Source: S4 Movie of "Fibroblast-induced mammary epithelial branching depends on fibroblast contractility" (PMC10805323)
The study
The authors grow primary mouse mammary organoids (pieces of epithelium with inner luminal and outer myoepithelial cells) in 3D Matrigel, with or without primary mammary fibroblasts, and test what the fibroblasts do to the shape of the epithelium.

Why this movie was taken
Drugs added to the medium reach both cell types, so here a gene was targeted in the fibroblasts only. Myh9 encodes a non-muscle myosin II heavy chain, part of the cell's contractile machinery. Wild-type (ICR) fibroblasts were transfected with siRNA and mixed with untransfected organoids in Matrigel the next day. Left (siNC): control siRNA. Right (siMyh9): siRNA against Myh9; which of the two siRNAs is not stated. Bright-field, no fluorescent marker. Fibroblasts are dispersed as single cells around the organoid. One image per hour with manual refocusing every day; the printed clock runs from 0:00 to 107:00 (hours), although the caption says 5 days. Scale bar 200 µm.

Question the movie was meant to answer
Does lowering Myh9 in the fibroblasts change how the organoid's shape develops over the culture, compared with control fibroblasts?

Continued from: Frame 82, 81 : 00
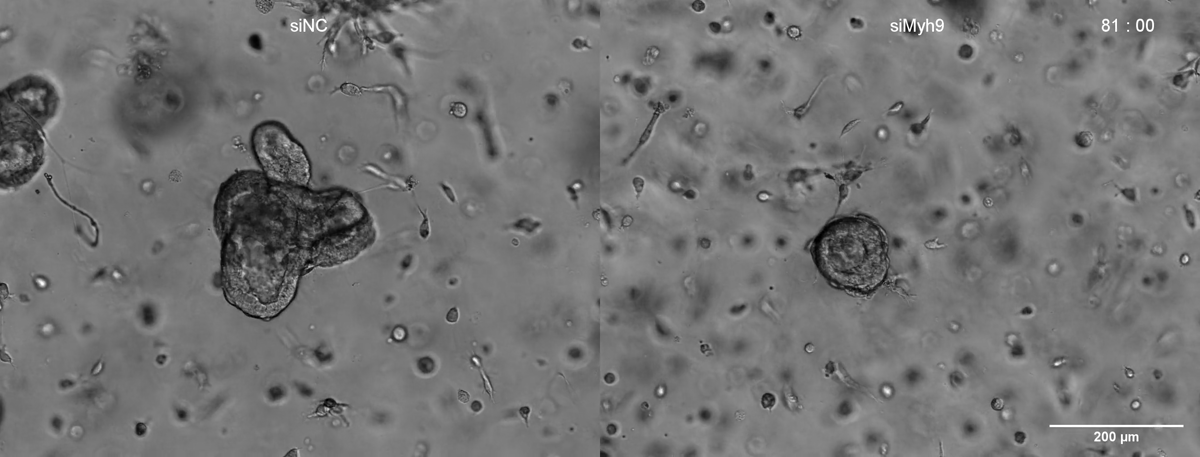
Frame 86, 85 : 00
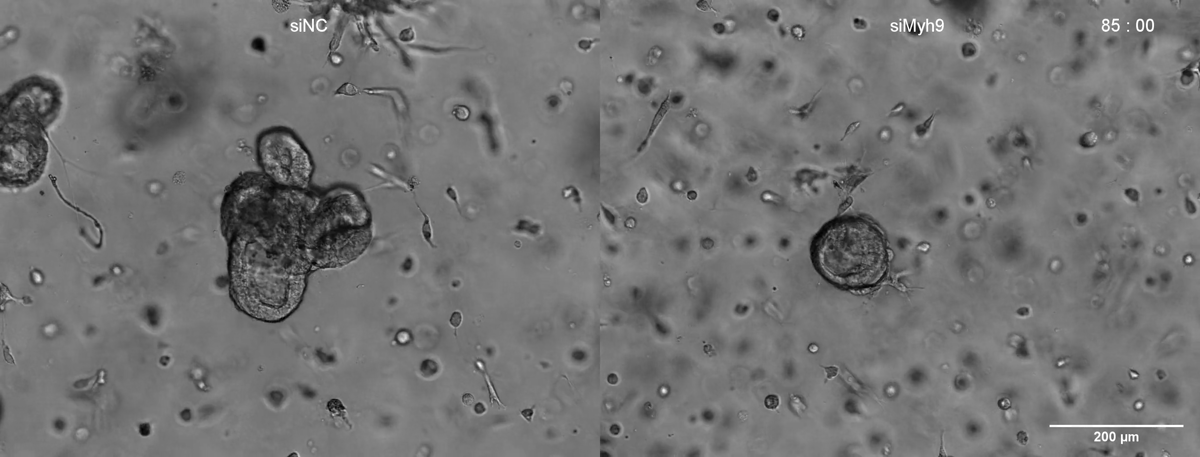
The control epithelium is rounding its side outgrowth and possibly starting to hollow its first bud. The side lobe changes from a low, blunt ridge to a domed knob over these four hours, and the groove between it and the first bud deepens. Its outer end does not advance, so its cells are probably rearranging, with local wall bending, rather than elongating the lobe. This strengthens the case for a second bud. The slender cell still spans the cleft on the lobe's other side.

Inside the first bud, a small dark slit near the base at 84 h is followed by a compact, outlined oval near the middle at 85 h. This could be a small lumen forming between polarising cells, a vacuole or a dying cell; a slight focus change could also expose it. The bud itself does not clearly lengthen.

In the siMyh9 gel, the cell body on the strand above the organoid completes its move, rounding up midway and then settling against the epithelium by 85 h. This is probably a fibroblast translocating along its own or a neighbour's process, so directed migration onto epithelium persists after knockdown. The organoid itself remains round and unbudded at nearly the same size.

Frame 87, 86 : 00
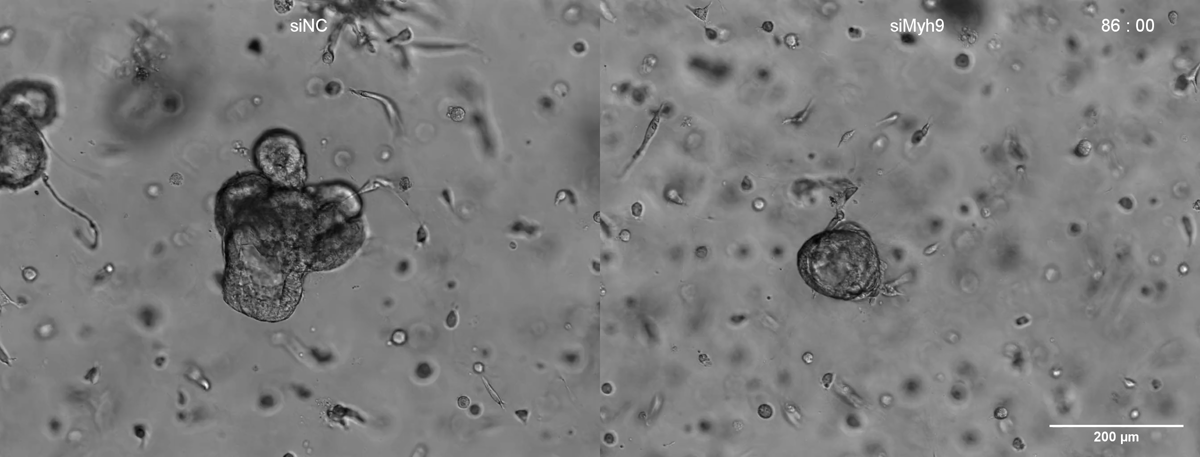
The gels were refocused between these frames, so the new detail mostly reveals existing organisation rather than an hour of growth. In the siMyh9 gel, thin, curved cells lie in layers over the upper and outer side of the organoid, giving it a slightly angular contour. They are probably fibroblasts flattened on the epithelium, though stretched epithelial cells cannot be excluded. A narrow cell still bridges the epithelium to the angular cell above it, and spiky cells remain attached on the opposite flank. Knockdown fibroblasts therefore probably maintain extensive contact, yet the body beneath has no bud, which shifts the likely deficit from reaching the epithelium to what they do there, such as pulling. Force itself is still unmeasured.

The control epithelium keeps its separate first bud and side lobe. The bud looks rounder and shorter in this plane, which is not evidence of retraction. It now shows a paler cellular rim around a darker granular centre with a short slit, in place of the small oval seen at 85 h. A wall around a central core would fit cells organising for a lumen, but an open cavity is still not resolved.

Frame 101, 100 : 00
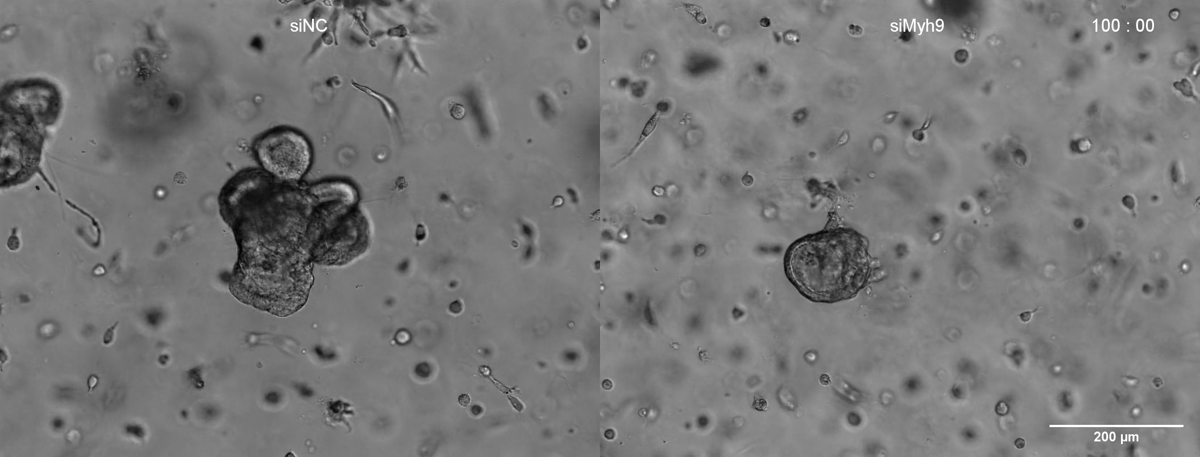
The control epithelium holds its branched form and adjusts it slowly, suggesting that the main shape changes came earlier. Its first bud becomes slightly broader and more oval, the side lobe stays separate, and the main lobe gains a waist as its outer end turns rougher. At the shoulder, the fibroblast-like cell straightens by 91 h, then shortens to a stub by 95–97 h, leaving a faint strand; the lobe persists without it. From the cleft between main and side lobes, a probable fibroblast extends forked processes at 88–95 h and draws them back by 97 h, so the cleft holds an active cell. On a neighbouring control organoid, a fibre that has lain in the gel since the start meets the border by 87 h, straightens, and parts at 98–99 h. Pulling by the epithelium or its fibroblasts could have snapped it, though digestion is possible.

The siMyh9 organoid stays unbudded but shifts about 20 µm sideways while most nearby cells hold position, so this is not stage drift. Residual fibroblast pulling, epithelial motility or local gel yielding could move it. The angular cell above collapses toward it by 93 h, leaving granular remnants, while the bridge's base widens into a cone on the epithelium. Another knockdown fibroblast rounds up from a stellate shape. Some contractility therefore probably remains, so the knockdown should not be read as abolishing force.

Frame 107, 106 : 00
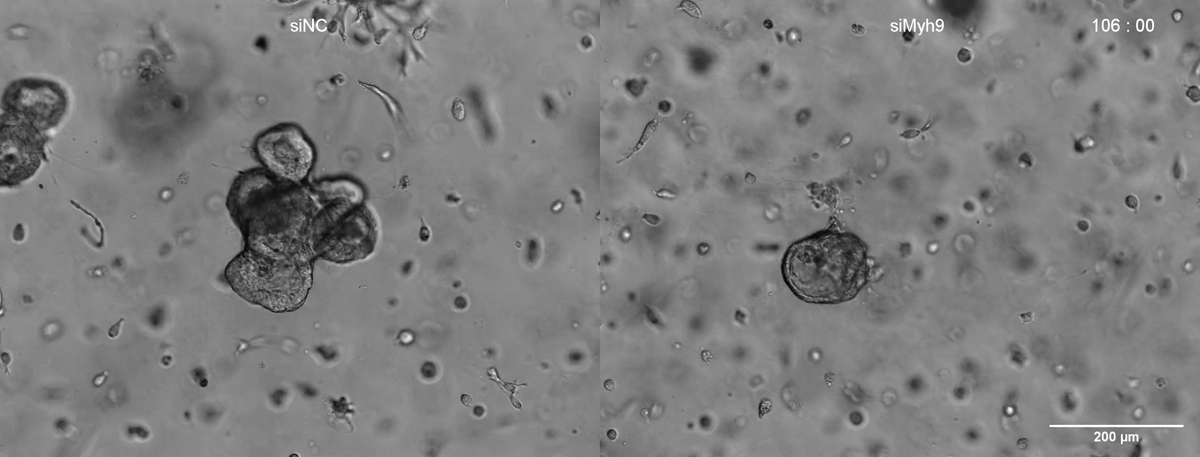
The control epithelium deepens the groove between its lobes late in culture, with little overall growth. The waist of its main lobe sharpens, and the rough outer end becomes a rounder, separate lobe. Local constriction and cell rearrangement probably contribute, though a small focus change near the end exaggerates the crispness. The first bud keeps its size and neck. A short process beside the adjoining shoulder lobe, just visible at 100 h, lengthens outward into a thin, straight strand by 103–106 h, while that lobe becomes more angular. This is probably a fibroblast renewing contact and may load the epithelium, but no outgrowth follows it. On the neighbouring control organoid, the inner piece of the broken fibre swings and is drawn in to a small nub at the border by 102 h, while the outer hooked piece stays where it lies in the gel. The epithelium or cells attached to it therefore probably still pull on material they hold.

The siMyh9 organoid stays rounded and unbudded. Its cone-shaped bridge shrinks beneath granular remnants, while a nearby knockdown fibroblast elongates. The contrast in shape therefore persists, consistent with fibroblast Myh9 supporting branching, but one pair with unequal starting sizes cannot prove it.

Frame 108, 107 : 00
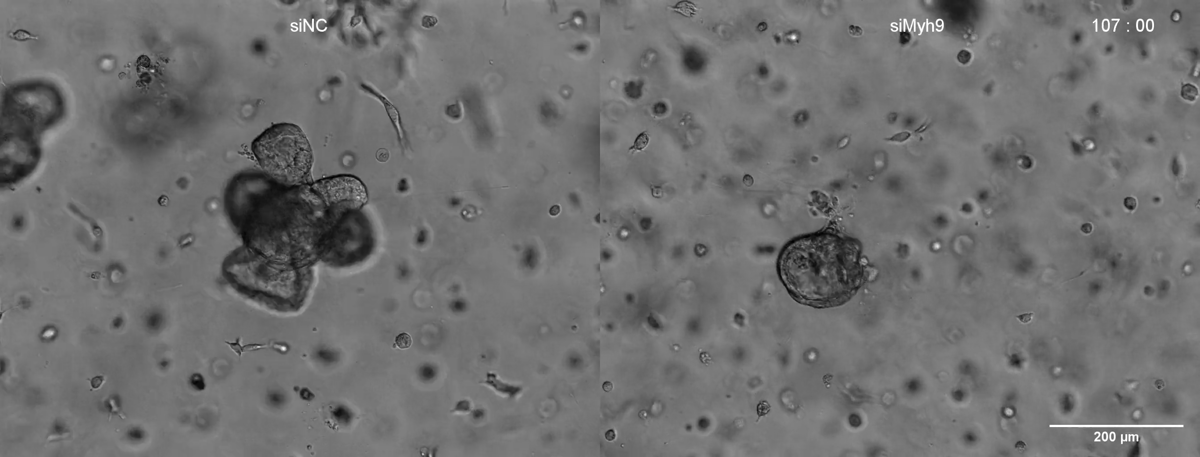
The control epithelium ends the movie as a three-dimensional cluster of lobes, while the siMyh9 organoid remains a single rounded body. The gels were refocused between these frames, so the new detail reveals existing structure rather than an hour of growth. The control's first bud and the small lobe beside it are now sharp while the other lobes blur, so the outgrowths lie at different depths and one plane underestimated the branching. The first bud looks cell-filled, without a clear lumen; the darker centre at 106 h was therefore probably partly a focus effect. A tapered strand at its neck could be stretched epithelium or a fibroblast, and the beaded material on its flank is probably a fragmenting cell.

The siMyh9 organoid keeps its small attached cells and the granular remnants above it, without buds. The result fits fibroblast myosin II helping to shape the epithelium, probably through tension, but neither force nor knockdown level is shown, and the starting sizes differed.

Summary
Mammary epithelium builds its own layered wall, while surrounding fibroblasts can influence its shape through growth factors, matrix remodelling and myosin-driven pulling. Only the fibroblasts received siRNA here. By 9 h both fragments had rounded and sealed, and by 24–29 h both showed an outer wall around a partly filled interior, so these steps did not evidently need normal fibroblast Myh9. Fibroblasts in both gels changed from round to spindle-shaped or stellate and touched epithelium early. The epithelia then diverged. From about 34 h the control folded into lobes, and a bulge at 45–48 h became a necked bud by 62 h. By 85 h it had a separate side lobe, and by 107 h several lobes lay at different depths. Cell rearrangement, local constriction and some proliferation probably contributed. The siMyh9 organoid roughly doubled its projected area between 9 and 48 h, not far below the control's approximately 2.5-fold, then lost about a third by 81 h (partly through refocusing). It stayed a single rounded body to the end, despite attached fibroblasts.

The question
Partly. With control fibroblasts the organoid budded and became multi-lobed; with siMyh9 fibroblasts it did not bud. Frames at 28 h show both still simple, 62 and 85 h show the divergence, and 107 h shows the final contrast. A neighbouring control organoid also changed from round at 28 h to lobed by 62 h, which adds modest support. In the paper's S5 movie, Myh9-knockout fibroblasts likewise left an organoid rounded for about 80 h while its control budded. In S1, a small fragment branched with FGF2, so small size alone need not prevent branching, whereas a fragment without fibroblasts or growth factor did not enlarge overall. Early expansion of the siMyh9 organoid therefore suggests that knockdown fibroblasts still gave some growth support. The result fits fibroblast myosin II promoting branching, probably through tension. However, only one siMyh9 organoid is followed, it began smaller (as did the S5 knockout organoid), and knockdown level, force and fibroblast number near the epithelium are not measured. Altered fibroblast survival or signalling could also contribute.

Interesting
1. The unbranched siMyh9 organoid moves roughly 100 µm between 28 and 107 h, after correction for stage drift; the control shifts far less. Uneven pulling, epithelial motility or gel yielding could explain this. I am confident of the movement, not the cause. Embedded beads and fibroblast ablation could separate these.

2. Cells, probably knockdown fibroblasts, touch the siMyh9 organoid from 8–9 h, line its border by 53–62 h and migrate onto it along a strand at 79–85 h, without budding. Contact may be insufficient without enough tension. I am moderately confident of contact, less so of its meaning. Labelled fibroblasts, traction microscopy and siRNA-resistant Myh9, wild-type or motor-dead, would test it.

3. In the control, a slender cell spans the cleft between two lobes from about 71 h, and a cell there extends and withdraws forked processes at 88–97 h. Fibroblasts may constrict or hold clefts rather than draw out tips. The first bud, by contrast, emerges as a cell-filled bulge before the long cell reaches its shoulder at 55 h, although other small cells already lay there. Confidence is moderate, because the cells are unlabelled and the cleft predates the clear strap. Two-colour 3D imaging and laser cutting of the cleft cell would test it.

